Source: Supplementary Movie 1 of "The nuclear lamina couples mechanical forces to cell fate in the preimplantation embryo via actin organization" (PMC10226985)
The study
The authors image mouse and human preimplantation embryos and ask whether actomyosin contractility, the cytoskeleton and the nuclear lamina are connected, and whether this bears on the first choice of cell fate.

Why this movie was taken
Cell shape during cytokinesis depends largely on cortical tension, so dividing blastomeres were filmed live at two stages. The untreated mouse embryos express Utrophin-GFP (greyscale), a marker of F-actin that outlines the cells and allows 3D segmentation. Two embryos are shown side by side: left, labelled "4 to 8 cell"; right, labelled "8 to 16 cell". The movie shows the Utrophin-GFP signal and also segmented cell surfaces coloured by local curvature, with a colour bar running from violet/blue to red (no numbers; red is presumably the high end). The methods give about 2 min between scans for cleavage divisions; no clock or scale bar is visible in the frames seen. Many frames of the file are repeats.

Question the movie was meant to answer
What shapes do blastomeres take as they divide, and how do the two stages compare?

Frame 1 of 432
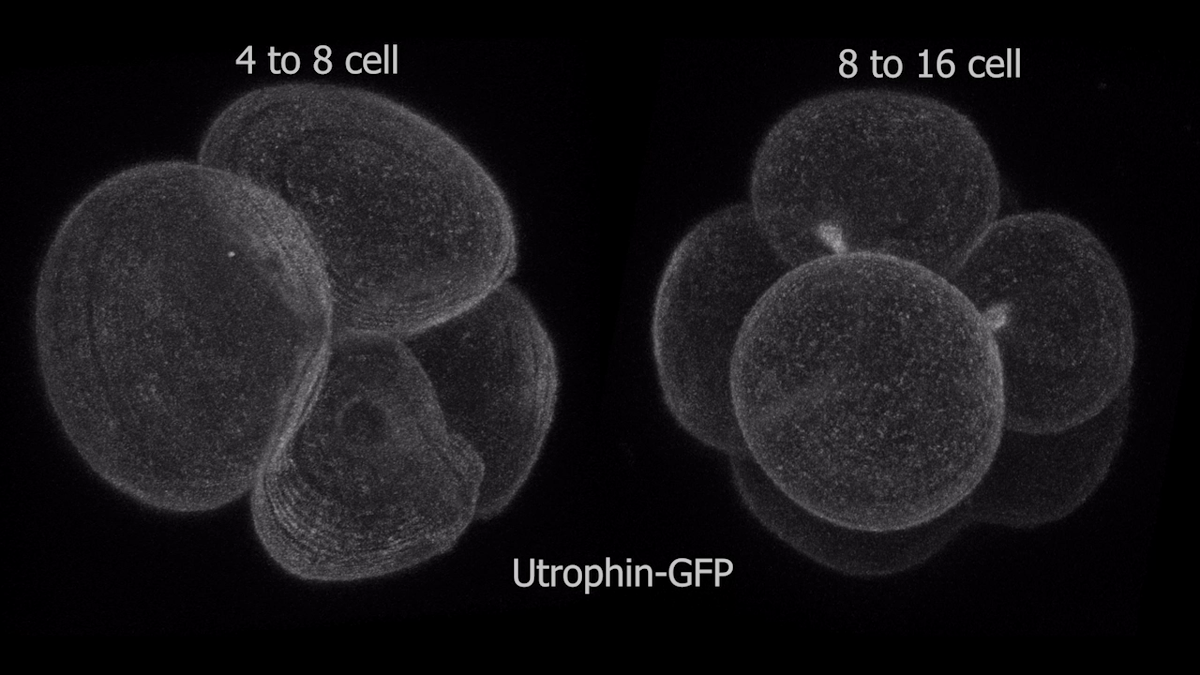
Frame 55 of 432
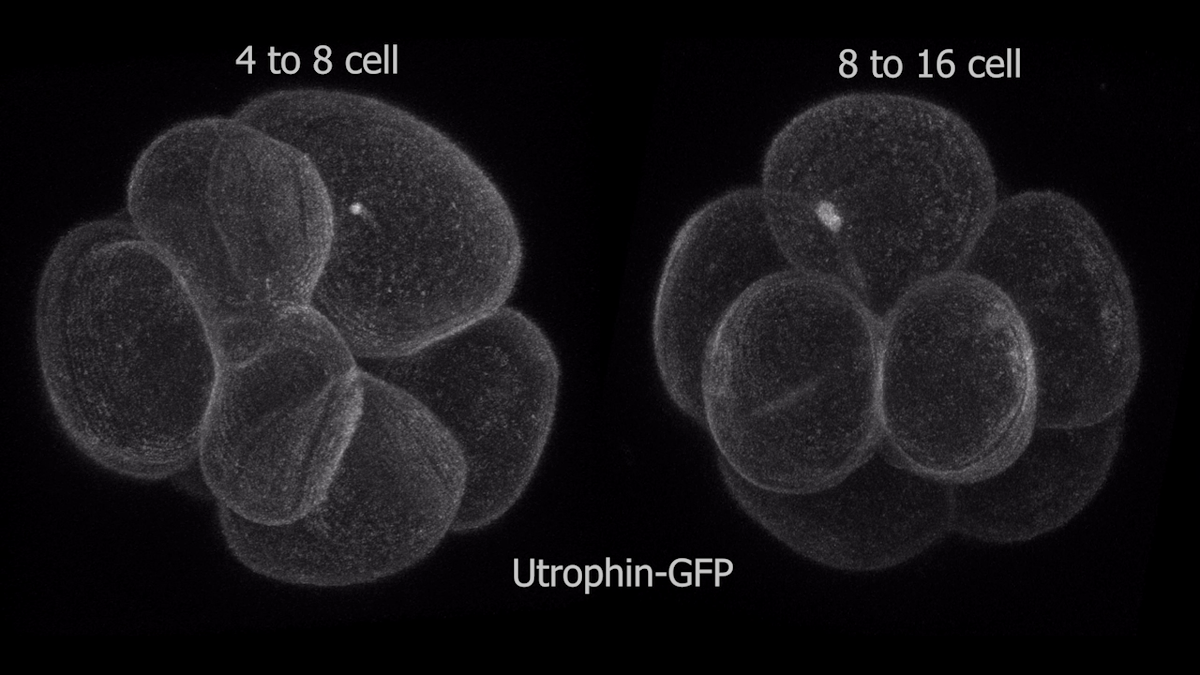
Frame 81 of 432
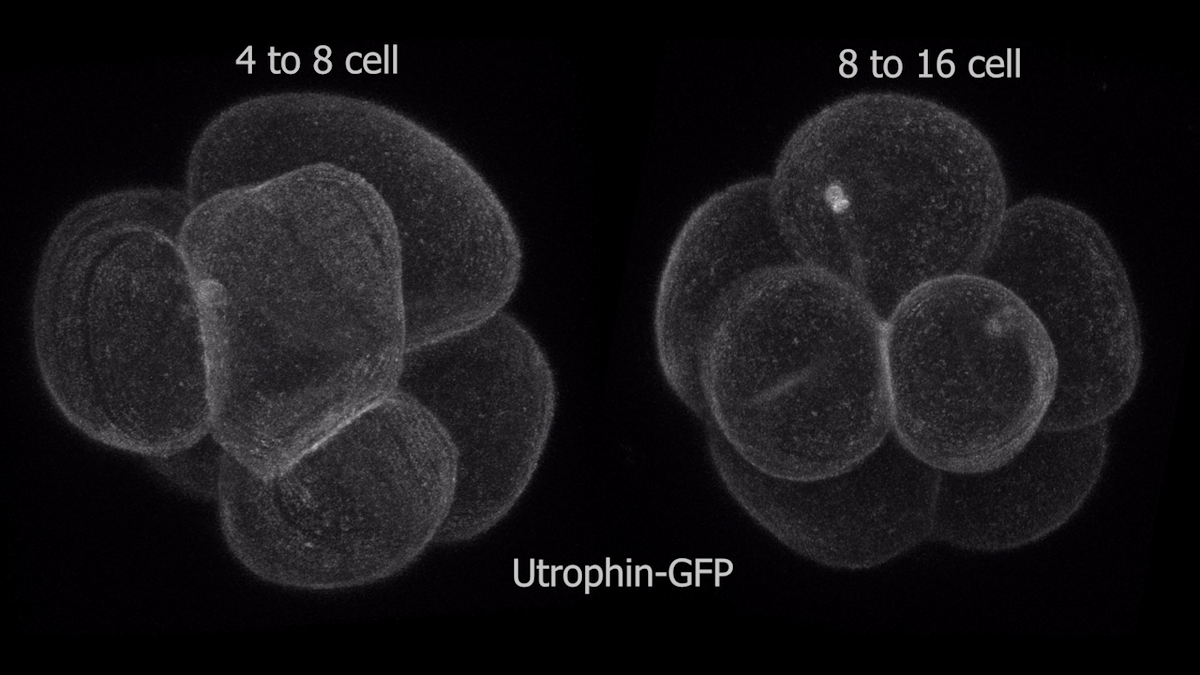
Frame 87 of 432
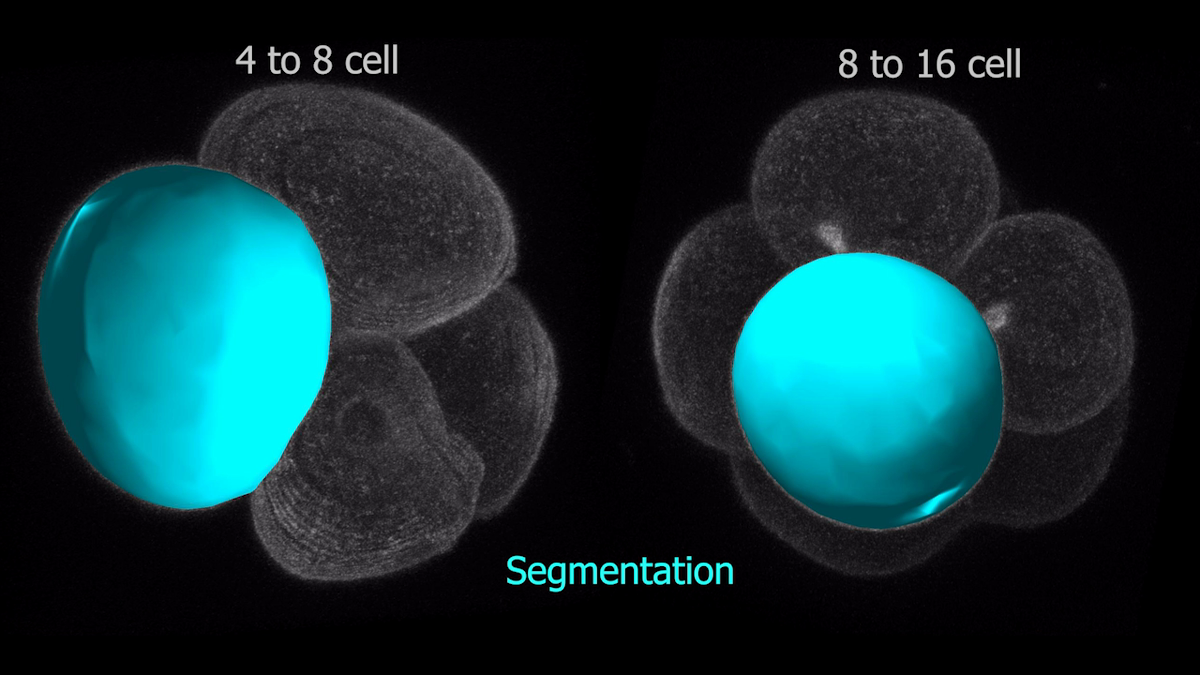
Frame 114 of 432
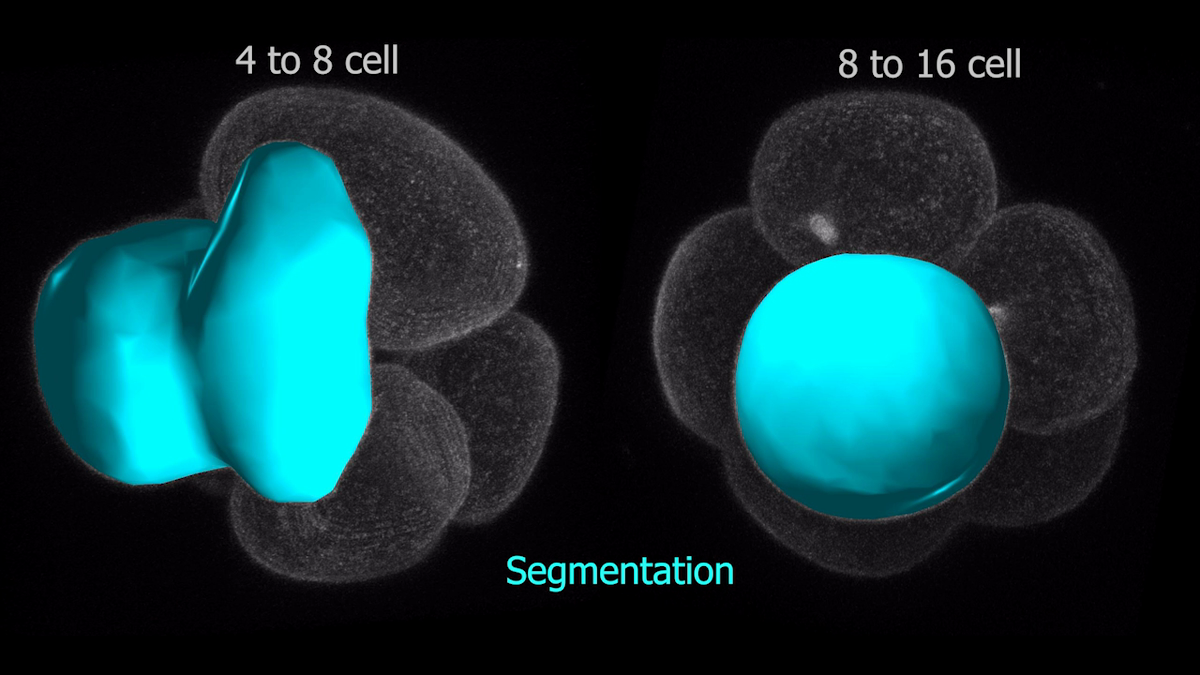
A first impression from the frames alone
A transient second waist, lined with F-actin puncta, pinches one daughter across the true furrow and then lets go. Seen: the stretched half develops a constriction roughly perpendicular to the cleavage furrow. A beaded row of F-actin puncta lies along its flank at 48-55. At 71 the waist is open and the puncta are gone, and segmentation follows one continuous cell throughout. Known: cortical contractility can become unstable in cytokinesis in cultured cells, and mouse blastomeres can show cortical contraction waves. Inference: a local contraction squeezes cytoplasm into two lobes and then relaxes. Crowded microvilli or folded membrane would give the same bright puncta, so they could be a result of the dent rather than its cause.

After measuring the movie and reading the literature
A dividing embryo cell's daughter pinches, then springs back
In the one filmed division of a four-cell mouse embryo, one of the two daughters was drawn into a dumbbell for about ten minutes while the cell was still being cut in two, and then filled out again; why it did so was not tested.

The cause of this shape cannot be settled here. Myosin, a membrane marker and isolated blastomeres were not filmed, and the count is one: one of two daughters in the single segmented 4-to-8 division, and neither daughter in the single 8-to-16 division.

The shape itself is real. The film has 13 distinct time points, replayed twice in colour. The edge away from the sister is smooth at frames 24-31, dents by 15, 27, 38, 37 and 27 px over five scans, and is smooth at frame 71. The unprocessed edge follows the same course. At its deepest the daughter is 104 px wide and 411 px long. At about 2 min per scan, the dent lasts roughly ten minutes. The sister and the 8-to-16 daughters stay compact.

Beside the sister, a dark patch bounded by bright arcs shrinks from 213 to 30 px and becomes a spot on the sister border. I infer that this is the true division ring seen at a tilt. The dent is deepest at 85-45 px and gone at the first scan after closure.

The actin signal points both ways. Along the flank that will dent, it rises from 85 to 126 before the dent, as a contraction might require, though the rise is broad and on the side facing neighbours. It then falls as the dent deepens, but so does nearby edge. The notch is never clearly brighter than the lobes (ratio 0.88-1.08). A bright cluster of puncta appears at frame 44, after the dent has begun, and fades; by spot count the excess is weak. Folded membrane or remnants of a released contact would look the same.

I still favour a mainly passive account, at less than even odds: the closing furrow displaces cytoplasm into two lobes of a soft daughter, which later re-rounds. Against it, the dent starts to relax before the patch has closed, and the 8-to-16 furrow closes with no waist, so closure alone is not enough. Contraction of the flank and wedging by neighbours, whose hidden faces were not measured, both remain open. Known contraction waves in these cells are faster and pause in mitosis.

The paper shows this very cell, two-lobed at 15 min and filled out at 30 min, in Fig. 1f, and describes highly irregular 4-cell-stage divisions with lower sphericity (n=11 against 8). What is added is only the course of the second waist in one cell. Counting waists in the authors' eleven divisions, with myosin and membrane markers, would decide its worth.

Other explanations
1. Active contraction of this flank (first reader), about 0.24. For: edge actin rises broadly before the dent, puncta at the crest, fast onset and release. Against: no notch-specific enrichment, actin falls as the dent deepens, puncta clearest after it starts. Periodic contraction waves of mouse blastomeres have 80-150 s periods and pause in mitosis, against a dent of about 10 min. Myosin needed; not available.

2. Neighbour wedging, about 0.22. For: lobes sit against two neighbours, lower lobe corner at their cleft; the pre-dent actin rise is on the neighbour-facing side, so it may be contact signal. Against: the notch faces one neighbour's side, not the cleft; the edge later advances about 80 px while that neighbour's outer outline moves about 2 px between 58 and 71. Its hidden near face was not measured.

3. Failed extra furrow, about 0.05. For: three lobes. Against: one closing patch. Spindle and chromosomes not imaged.

4. Rotation or projection exaggerating the reopening, about 0.07. The surface in Fig. 1f also shows a dumbbell.

PUNCTA: folded membrane, microvilli or remnants of a released contact would look the same; a membrane marker is needed.

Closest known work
Nearest: PMC10226985 (source; opened): the same cell and shapes, reported as irregular morphology and lower sphericity. Left as new: the time course of the second waist, its reopening, its timing against the closing patch, and the edge-actin course, in one cell.

PMC8982894 (opened): contraction waves in mouse blastomeres, period 150 to 80 s, paused in mitosis; surface tension decreases up to the 8-cell stage. Same cells; the passages read show no dumbbell daughter.

PMC8065111 (opened): polar actin loss, softening and blebbing in anaphase; shape events at poles, but in cultured human cells and as blebs.

PMC8843819 (opened): first mouse cytokinesis timed by protein exchange; the passages read do not treat this shape.

PMC3382600 (abstract opening only): artificial confinement and multi-daughter division.

Ten searches found no match, in open papers' titles and abstracts only.

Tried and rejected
Colour replays as repeats: rejected. Segmentation artefact: rejected by the raw contour. Bleaching or display change: rejected, interior and neighbours flat. My own first claim that falling edge actin argues strongly against contraction: withdrawn, since the signal rose before the dent and the fall is shared by nearby edge. My claim that ring closure explains the waist: narrowed, since the 8-to-16 furrow closes without one. Blob at frame 64 as a punctum: rejected, mobile particle. Principal-axis waist at 71-84: not a waist, so hull depth was used. First contour script failed and was rerun.

